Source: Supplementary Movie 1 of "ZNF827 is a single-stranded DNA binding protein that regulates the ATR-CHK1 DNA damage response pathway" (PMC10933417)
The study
The authors ask whether ZNF827, a C2H2 zinc finger protein known from earlier work at telomeres maintained by recombination, has a role elsewhere in the genome, in DNA replication and the DNA damage response. They use human cancer cell lines and purified proteins.

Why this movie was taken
It is a live imaging view of ZNF827 together with RPA, the protein complex that coats exposed single-stranded DNA, including during normal replication. U-2 OS (human osteosarcoma) cells express HaloTag-ZNF827, labelled with a fluorescent TMRDirect ligand (red), and GFP-RPA32, one subunit of RPA (green); overlap of the two appears yellow. No drug treatment is stated for this movie. It is a single merged two-colour panel. The methods give imaging from 48 h after transfection, with a 40x objective, at 37 °C and one image every 5 min; no clock or scale bar is visible in the frames supplied.

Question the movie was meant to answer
Where are ZNF827 and RPA32 in living cells relative to each other, and how does this change over time?

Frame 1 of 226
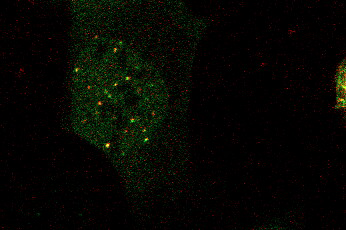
RPA, a three-subunit complex that includes RPA32, coats single-stranded DNA wherever the helix is opened, as at replication forks or during repair. It protects the strand and serves as a platform for other proteins, including checkpoint kinase ATR's partner ATRIP. ZNF827 is a zinc finger protein known from telomeres maintained by recombination, the ALT pathway that U-2 OS cells use. The movie asks whether ZNF827 gathers where RPA does, and whether the two stay together over time.

The main cell is in interphase, with an intact oval nucleus. Most of its GFP-RPA32 is a diffuse pool, somewhat denser in the nucleus than in the cytoplasm and sparse in rounded areas that are probably nucleoli. Against this pool, about twenty small nuclear foci stand out. Most contain both RPA32 and HaloTag-ZNF827, while others are dominated by one protein, so the association is already present but incomplete. So limited a set of discrete foci, rather than the many fine ones typical of early S phase, could be ALT telomeres, damaged sites or clustered forks; no telomere or replication marker distinguishes them. A neighbouring cell, only partly in view, carries much more of both proteins, perhaps because expression differs between transfected cells.

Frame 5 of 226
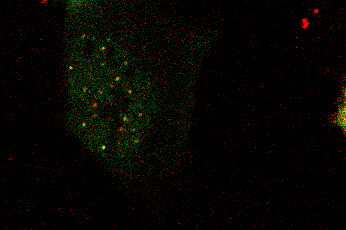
ZNF827 and RPA32 keep sharing long-lived sites over about 20 minutes. Several foci, including those at the lower and left nuclear margins and one near the centre, can be followed with both proteins present, and they hold their relative positions as the nucleus shifts slightly. That suggests attachment to chromatin, with either protein stably bound or exchanging at a lasting site; brightness alone cannot tell these apart. A neighbouring pair at the lower right margin stays bright for 15 minutes, then dims in the latest image. ZNF827 and RPA32 weaken there together, so a site slipping out of focus is a simpler reading than RPA unloading. There is no rise in focus number, so nothing here indicates new damage or S-phase entry.

The cell remains motile, its upper corner spreading while its lower tail fades and shortens. The bright neighbour changes its outline within minutes, with pointed projections, so it is probably the edge of a rounded or blebbing cell.

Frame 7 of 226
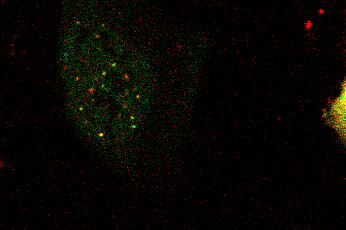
ZNF827 and RPA32 stay at a largely fixed set of sites, each with its own balance of the two. The focus at the lower nuclear tip keeps both proteins, the one near the lower left margin stays RPA-rich, and one left of centre stays ZNF827-rich. The pair at the lower right margin that dimmed in the previous image is bright again within 5 minutes, at about its original strength. Both proteins return together, so the dimming was brief and probably a small change of focus, and it gives no evidence that RPA unloaded or newly loaded there. The pair then leans toward RPA in the latest image. The foci travel together as the nucleus moves a short way, consistent with sites held in one chromatin scaffold, and their number does not clearly rise.

The bright neighbour advances steadily as a broad wedge rather than projecting and withdrawing, so blebbing, suggested earlier, is less likely than spreading or displacement of a rounded cell. Both proteins fill its visible edge without resolvable foci.

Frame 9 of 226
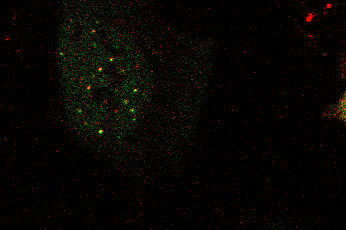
ZNF827 and RPA32 keep occupying the same nuclear sites, while their ratio at one of them shifts within 10 minutes. A focus near the right margin goes from ZNF827-rich to even and then slightly RPA-rich. Two foci near the nuclear centre gain a little ZNF827 relative to RPA32 over the same time, but one of them leans toward RPA in between and the changes are barely larger than the noise. A uniform change of focus or bleaching should not push sites opposite ways, so partly independent loading is possible, though small movements between the colour exposures could give the same result. The lower-tip focus holds both proteins throughout. The lower right pair keeps RPA32, with some dimming and less ZNF827 at one member. A focus becomes clear at the left margin while a ZNF827-rich one near the centre fades, so the total hardly changes and there is no sign of widespread new single-stranded DNA.

The bright neighbour reverses its advance: its wedge narrows and dims while a thin tip lingers, probably an adhesion holding the edge as the cell retracts.

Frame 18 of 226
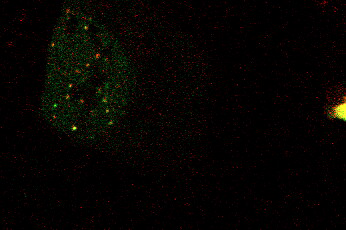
ZNF827 and RPA32 remain at discrete nuclear sites over about 45 minutes, and changes in their ratio can now be seen to persist. The lower-tip focus keeps both proteins throughout. The lower-left focus stays RPA-rich and becomes more distinct, while the left-margin focus changes from RPA-rich to ZNF827-rich about midway and stays that way. RPA may have left there while ZNF827 remained, or ZNF827 may have accumulated, although focal tilt could contribute. Lasting, site-specific differences support partly independent binding. The foci travel together as the nucleus migrates away from the fading cytoplasmic flap, which is probably thinning, retracting or leaving focus. Focus number does not clearly rise.

The neighbour's edge recedes, then a dense lobe rich in both proteins appears within about 10 minutes and persists. It is probably a rounded cell body or large bleb, so blebbing should not have been discounted. The saturated overlap there says nothing about shared DNA binding.

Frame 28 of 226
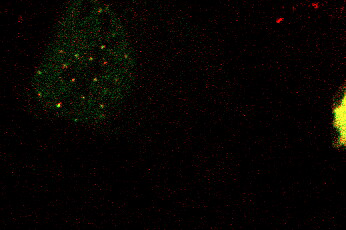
ZNF827 and RPA32 keep their shared sites while the nucleus around them is turned and reshaped. The lower left corner is drawn outward while the opposite edge barely moves, so the nucleus goes from oval to pear-shaped, and the focus pattern turns with it by roughly 15 to 20 degrees, the upper foci moving right relative to the lower ones. Most of that turn happens within about 15 minutes, near the middle of the interval. Cytoskeletal pulling or pushing on the nuclear envelope probably does this as the cell migrates. Most foci shift with the nearby chromatin instead of dispersing, which supports attachment to it, and their number stays roughly the same.

The lower-tip focus still holds both proteins. The RPA-rich lower-left focus is distinct for the first half, then dims markedly as that corner deforms, so its earlier strengthening did not last. RPA may be unloading as single-stranded DNA is covered or refilled, but deformation could also tilt the site out of focus.

The neighbour extends a pointed process, broadens, withdraws it, then bulges again: repeated protrusion and retraction, with its saturated overlap still uninformative about DNA binding.

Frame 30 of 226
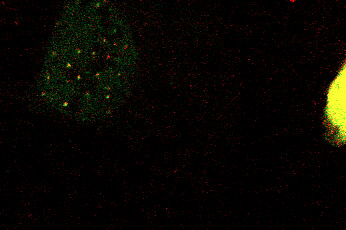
The nucleus turns back by several degrees within the cell, carrying its ZNF827 and RPA32 sites round together. Over 10 minutes, foci on its right move upward, those near the bottom shift right and the uppermost shifts slightly left, while the drawn-out lower-left corner is pulled back in. Because this reverses the preceding turn as the corner recovers, the nucleus is probably recoiling through its cytoskeletal attachments as pull on that corner relaxes. The foci largely keep their arrangement, so chromatin anchoring remains the best reading, and their number is similar.

The bright lower-left focus keeps both proteins and a ZNF827-rich focus right of centre stays so. One left of centre goes from ZNF827-rich to RPA-rich to mixed in successive images. Rotation and tilt could produce this, so brief ratio swings are weak evidence of independent loading.

The neighbour's indented edge swells into a smooth, enlarging dome with a thin, dimmer margin beneath, more like a rounded cell body moving into view than a small bleb.

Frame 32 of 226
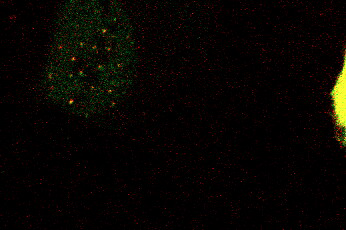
The nucleus keeps turning the same way while also moving upward, and its ZNF827 and RPA32 sites travel with it. Over 10 minutes, right-hand foci rise most, while those near the bottom also shift right. The drawn-out lower-left corner rounds up further, so the nucleus is probably recoiling elastically as the cytoskeletal pull relaxes. The foci keep their arrangement through turning and reshaping, which again fits chromatin anchoring, and their number stays similar.

The bright lower-left focus holds both proteins throughout. The focus right of centre that was ZNF827-rich now shows both but is dimmer, and an RPA-rich one at the lower right also becomes mixed. Either protein could have loaded or left, but each mixed state appears only in the latest image, during rotation, so tilt or noise remains possible.

The neighbour's dome recedes, leaving a small pointed edge, so the enlargement I took for a cell body moving into view was not sustained; it resembles another protrusion-retraction cycle or a shifting rounded cell.

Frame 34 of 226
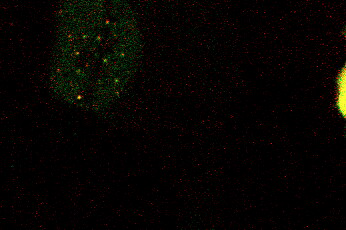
The nucleus keeps turning the same way while translating, and it carries its ZNF827 and RPA32 sites along. Right-hand foci rise more than left-hand ones and bottom foci shift right more than top ones, mostly in the second 5 minutes. The cytoskeleton is probably still moving the whole nucleus, as elastic recoil alone would not explain this continued displacement. The foci keep their arrangement, which again fits chromatin anchoring. Slightly fewer are visible, but the upper nucleus is leaving view, so site loss cannot be concluded.

The bright lower-left focus becomes ZNF827-rich for one image, then returns to an even mix, showing how far the ratio can swing without lasting change. The lower-right focus is RPA-rich again, so its mixed state was transient. The uppermost focus turns ZNF827-rich only now and needs confirmation.

The neighbour's pointed edge and thin margin withdraw, leaving a smaller rounded edge, consistent with continued retraction.

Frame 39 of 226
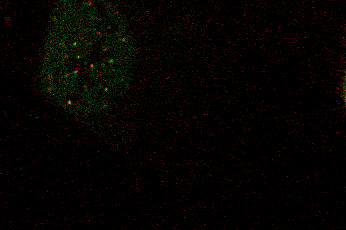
The nucleus reverses its climb: after about 10 minutes nearly in place, it moves back down and toward the left for about 15 minutes, carrying its ZNF827 and RPA32 sites along. The whole focus pattern shifts by a similar amount, with only a slight turn back, so the sustained rotation has ended; the cytoskeletal forces on the nucleus have probably rebalanced. Below it, a faint RPA32-containing flap extends, suggesting renewed spreading there or cytoplasm returning to focus.

The lower-left focus keeps both proteins despite swings in their ratio. The lower-right focus stays mostly RPA-rich but nearly vanishes for one image before returning, so brief loss need not mean RPA unloading. The uppermost focus followed earlier wavers between mixed and ZNF827-rich, ending ZNF827-rich, so that bias is lasting but modest. Another focus reappears above it as the upper nucleus returns to view, supporting the view that sites were hidden rather than lost.

The neighbour's edge narrows, thins and almost leaves view, probably through continued retraction or migration.

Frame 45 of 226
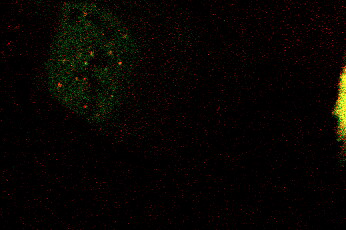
The nucleus first continues down for about 10 minutes, pauses, then moves rightward and resumes its earlier sense of turning. Bottom foci shift right more than top ones, while right-hand foci rise. The cytoskeletal forces have probably shifted again, so the end of rotation in my last note was only a pause. Most ZNF827 and RPA32 sites can still be traced through both movements, as expected if they are anchored in chromatin.

The right-hand focus goes from RPA-rich to mixed for about 25 minutes, so ZNF827 probably became more prominent there. Its final ZNF827-rich state is weaker evidence, because the uppermost and lower foci show the same bias in that image, suggesting tilt, focus or a change in relative signal as much as RPA unloading. The lower-left focus dims midway, making its later identity uncertain. Focus number shows no sustained rise.

The neighbour almost leaves view, then advances over 20 minutes as a dense, pointed wedge, so its retraction was temporary; the saturated overlap remains uninformative about shared binding.

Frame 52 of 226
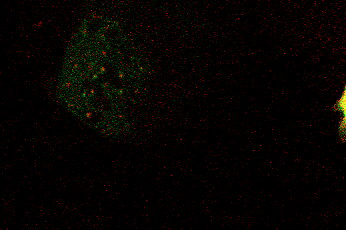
The nucleus reverses its turn, carrying its ZNF827 and RPA32 sites with it. After about 10 minutes with little movement, it shifts down and rightward: right-hand foci descend much more than left-hand ones, and upper central foci move right more than bottom ones. The whole nucleus turns by roughly 15 degrees. Cytoskeletal forces on the envelope probably swing in direction rather than drive sustained spinning. Most foci keep their neighbours, consistent with chromatin anchoring.

RPA32 foci have become scarcer. About sixteen were distinct two hours ago and only six or seven are now, while the diffuse nuclear RPA32 pool is unchanged, so bleaching cannot explain it. ZNF827 foci fall less, from about nineteen to fourteen. RPA has probably left many sites as their single-stranded DNA was filled or covered, although the area of nucleus in focus also shrinks. The bottom focus stays ZNF827-rich with some RPA. Two adjacent lower-left foci end with one RPA-rich and the other holding more ZNF827; such closeness makes tilt a weaker explanation than local binding differences, although noise remains possible.

The neighbour broadens for about 10 minutes, then withdraws to a small point, repeating its protrusion-retraction cycle.

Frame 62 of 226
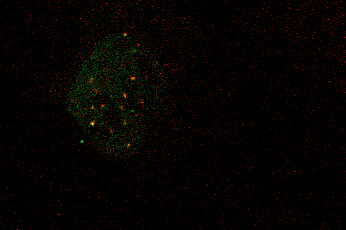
ZNF827 and RPA32 again stand out together at the main lower-left focus. It is dim and ZNF827-rich at first, then both proteins brighten there within about 15 minutes and remain, with swings in ratio, to the end. Because they rise together, the site has probably come back into focus; nothing shows RPA gathering on ZNF827 that was already there. Other sites remain mixed or dominated by one protein, and RPA32 foci stay as scarce as before.

A new RPA-rich spot without detectable ZNF827 emerges just outside the lower-left nuclear edge, brightens and lasts at least 40 minutes. It shifts left together with the nearby nuclear focus near the end. It lies where the cytoplasmic signal is already faint, so it could be a small micronucleus, an escaped DNA fragment, a GFP-RPA32 aggregate, or something at or beyond the cell's thin edge. Without a DNA marker, it cannot be counted as a chromatin site.

The nucleus narrows and, after a brief swing back, resumes its turn, by roughly 20 degrees over the last 25 minutes and fastest at the end, so the reversal was lasting. The neighbour withdraws unevenly and leaves view.

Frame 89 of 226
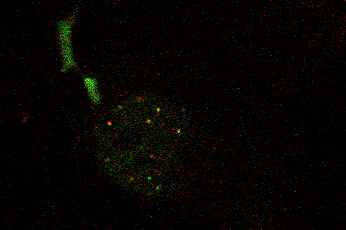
The nucleus, after about 45 minutes of mostly downward drift, turns strongly in the same sense as before and rounds up. Over the next 90 minutes its main shared focus travels from the lower left to the upper left, roughly 75 degrees, while an RPA-rich focus passes from the lower right to the bottom. Cytoskeletal forces probably drive the turn, with ZNF827 and RPA32 sites carried on chromatin.

The main focus is ZNF827-rich at first, mixed again, then ZNF827-rich and dim before brightening, so its ratio moves both ways and gives no loading order. Two upper-right foci end with both proteins prominent. RPA32 foci remain few, about six to nine at a time against twelve to sixteen for ZNF827.

The RPA-rich extranuclear spot slides rightward beneath the nucleus, against its turn, and ends farther away and fading, so it is not attached to the rotating chromatin.

Two elongated RPA-rich bodies, linked by a faint strand, arrive mainly in the last 20 minutes. They are probably parts of a neighbour's process, advancing toward this nucleus.

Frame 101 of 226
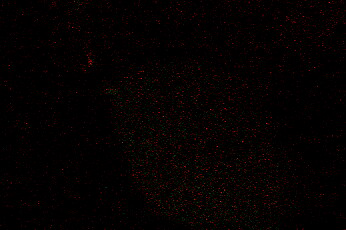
The cell enters mitosis and loses its nuclear envelope. For the first 45 minutes the nucleus drifts down and right, turning only about 15 degrees more, and keeps foci that contain ZNF827, RPA32 or both; several are prominent at the end of that period. In the next image, 5 minutes later, most foci have faded and the upper nuclear edge is deeply notched. In other cells, dynein working on microtubules tears the envelope apart at this stage [PMC5974750], and such a notch is probably where that pull acts. Another 5 minutes later the nuclear border is gone, and both proteins are faint and diffuse through the cell. RPA32 roughly doubles in the former cytoplasm at that moment and ZNF827 rises by half, as expected when the nuclear pool mixes with cytoplasm and not if the nucleus had merely left the focal plane. RPA32 and ZNF827 have probably left chromatin as it condensed, although chromosomes cannot be made out yet.

The neighbour's RPA-rich bodies narrow, then fade within about 30 minutes, so their advance did not last.

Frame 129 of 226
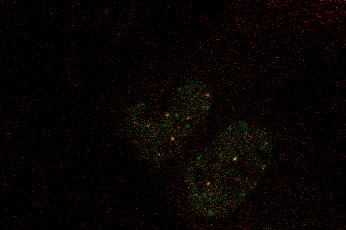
The cell divides, which settles the mitosis. RPA32 and ZNF827 stay diffuse for about 35 minutes and are kept out of the chromosomes: by 20 to 25 minutes an unlabelled bar, darkest for RPA32, crosses the cell as expected of a metaphase plate. At 35 minutes the cell has narrowed and two such bars lie apart, as in anaphase, and by 40 minutes it is two lobes. At 50 to 55 minutes both proteins gather in two new nuclei, one lobed like a crescent.

ZNF827 refills the nuclei first, reaching its plateau within about 15 minutes, while RPA32 keeps building for about an hour, probably by import through re-formed envelopes. Foci follow the same order: about a dozen hold ZNF827 within 10 minutes, when only three to seven show RPA32, and the two are similar in number an hour later. ZNF827 may mark these sites first, but RPA may simply need its nuclear pool to recover. The daughters are probably in early G1, so ALT telomeres or lesions carried through mitosis fit better than replication; U-2 OS cells are known to inherit RPA-marked telomere lesions [PMC8219667].

Meanwhile the upper nucleus folds into a kidney shape and the lower one elongates, probably shaped by the cytoskeleton as the daughters respread.

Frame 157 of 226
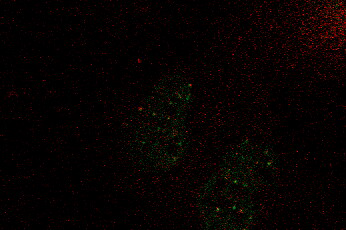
The daughter nuclei are still being reshaped and moved apart more than 3.5 hours after they first became visible. The upper nucleus folds further within 10 minutes, until its lobes look separate for about 25 minutes. They rejoin by 40 minutes, and over the next hour the nucleus opens into an elongated oval, so this was a fold in one nucleus rather than fragmentation. Cytoskeletal forces probably relax or redistribute as the daughter spreads. The lower nucleus stays slightly indented and drifts down, partly out of view.

RPA32 becomes the more prominent partner at many foci, especially in the lower nucleus, where several small RPA-rich sites stand out from about 70 minutes; some still contain ZNF827 at the end. The number of RPA32 foci does not rise, staying near five to twelve per nucleus, so this is a change of balance. RPA may be holding single-stranded DNA at ALT telomeres or inherited lesions, which in other work can persist through G1 [PMC8219667]. However, nuclear ZNF827 loses about two-thirds of its excess over the cytoplasm while RPA32 loses about a third, so bleaching, turnover or focus could tilt the ratio.

A ZNF827-rich haze strengthens at the upper right, probably an out-of-focus neighbour.

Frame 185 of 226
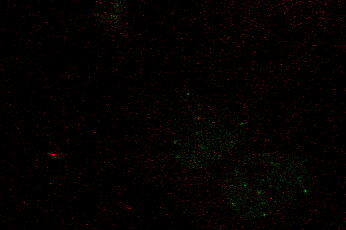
The daughter nuclei are still being reshaped, and they now draw closer together, so the separation I noted earlier did not continue. The upper nucleus becomes pear-shaped within 45 minutes, then shifts right and down. The lower one bends between about 95 and 115 minutes, then rounds up and returns to view. Cytoskeletal forces probably drive both changes.

ZNF827 is again prominent with RPA32 at several foci in both nuclei at 45 minutes, so its earlier dimming was not lasting loss from those sites. Many foci are RPA-rich by 70 minutes. The upper nucleus then shows fewer, falling from about eight to three or four, but its visible area shrinks by more than half at the same time, so it is leaving the focal plane. The lower nucleus, which stays in focus, keeps roughly seven to eleven RPA32 foci throughout. So the single-stranded DNA sites have not visibly resolved, and nothing suggests S-phase entry.

An RPA-rich focus at the upper nucleus's narrow tip stays behind as the main body moves away; it lies in a thin extension or outside the nucleus.

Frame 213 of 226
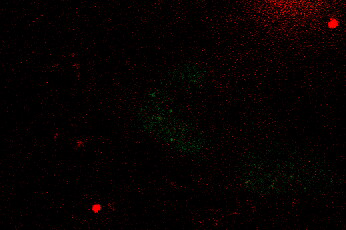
The upper daughter nucleus keeps folding and reopening. Its tip swells into an apparently separate lobe within 45 minutes and rejoins the main body by 95, then the nucleus looks divided again at the end. Shifting cytoskeletal pull on a deformable nucleus probably explains this, with the connecting fold hidden or out of focus. The lobe contains diffuse RPA32 and foci, so the tip focus I placed in a thin extension or outside was probably inside it.

The upper nucleus regains RPA32 foci within 25 minutes as more of it comes back into focus, which supports focus as the reason they had gone. A lower-left focus in the other daughter is bright and RPA-rich at 70 minutes, then holds both proteins for about 40 minutes before fading as that whole nucleus dims. Nothing suggests S-phase entry.

Saturated spots in the ZNF827 channel arrive outside the nuclei without RPA32. They are probably ligand-laden debris or vesicles rather than chromatin sites.

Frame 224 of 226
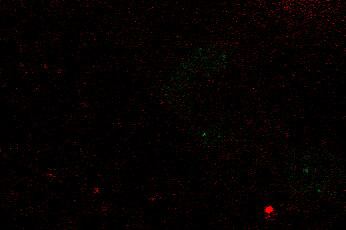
The upper daughter nucleus stays folded, but its bulk shifts from the lower arm to the upper one. It looks continuous and C-shaped within 10 minutes. Its lower part then narrows until, by the end, only a small lobe with a bright RPA-rich focus shows there. Because the apparent gap closes in the upper arm and reappears in the lower, a folded nucleus passing partly out of focus fits better than true division, and cytoskeletal forces probably keep bending it.

In the other daughter, the lower-left focus again shows both ZNF827 and RPA32 for much of the interval, so its earlier fading was not lasting dissolution. It is missing in the last image as that nucleus shifts right and down, leaving two RPA-rich foci. With nuclear ZNF827 now near background, lost label or focus explains this as well as unbinding. Nothing suggests S-phase entry.

The saturated ZNF827-channel spots fade or appear independently of the nuclei, supporting mobile debris or vesicles.

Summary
RPA protects exposed single-stranded DNA, and ZNF827 probably binds chromatin at some of the same sites. From the start, the interphase nucleus holds a diffuse RPA32 pool and about twenty foci, most containing both proteins. For about 8 hours most foci travel with the nucleus as it migrates, deforms and turns in alternating directions, consistent with chromatin anchoring and cytoskeletal forces on the envelope. Between about 2.5 and 4 hours, RPA32 foci fall from about sixteen to seven while the nuclear RPA32 pool stays level; ZNF827 foci fall less.

At about 8 h 10 min the upper nuclear edge notches and most foci fade; 5 minutes later the nuclear border is gone and both proteins are diffuse. At about 8 h 40 min an unlabelled bar, the probable metaphase plate, shows both excluded from chromosomes. The cell is two lobes by about 9 h, and two nuclei are visible by about 9 h 15 min. ZNF827 refills them within about 15 minutes and RPA32 over about an hour. Until about 18.5 hours the daughters fold and reopen while foci come and go, partly with focus. RPA-rich foci predominate at the end, when ZNF827 is near background. No clear S-phase pattern appears.

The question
The movie answers it partly. ZNF827 and RPA32 share many discrete nuclear foci, but not all (frames 1 and 28). One shared site can be followed, with brief gaps, for about 8 hours while its ratio fluctuates (frames 1 to 98). Both proteins disperse and avoid chromosomes at mitosis (frames 100 to 108) and share foci again in the daughters (frames 129 to 185), so the association is re-established after division.

ZNF827 foci are seen before RPA32 foci after division, but the slower return of the RPA32 pool could explain that. Elsewhere focus, noise and bleaching or label loss affect the ratio; the RPA-rich foci in frame 224 do not prove that ZNF827 left. Overlap at this resolution is not evidence of binding. Without telomere, damage or replication markers, and with one main cell expressing tagged proteins, the nature of the sites remains open.

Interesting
1. About a dozen ZNF827 foci appear within 10 minutes of the nuclei re-forming, and RPA32 foci catch up over an hour. ZNF827 might mark ALT telomeres or inherited lesions, which are known to carry RPA in U-2 OS G1 cells [PMC8219667], before RPA gathers. I am confident of the order seen, but not that ZNF827 recruits RPA. Image z-stacks with TRF2, 53BP1 and PCNA markers, then deplete ZNF827 and measure RPA return.

2. RPA32 foci more than halve some 4 to 6 hours before mitosis. In other U-2 OS cells G2 lasts roughly 3.5 to 4 hours [PMC6423720], so this might be the end of S phase. The fall is clear, though the nucleus in focus also shrinks; the link to S phase is a guess that a PCNA marker would test.

3. An RPA-rich spot without detectable ZNF827 appears outside the nucleus at about 4 h 20 min, slides against the nuclear turn and fades after about 7 h. It could be a micronucleus, escaped DNA, an aggregate or something outside the cell. I am fairly sure it is not attached to nuclear chromatin. A live DNA dye and lamin or cGAS staining would help.

4. The nucleus turns and reverses for hours, and one daughter nucleus repeatedly folds. Shifting cytoskeletal pull may drive both. The movements are clear but the cause is a guess. Disrupt LINC complexes or depolymerise microtubules while imaging lamin in three dimensions.

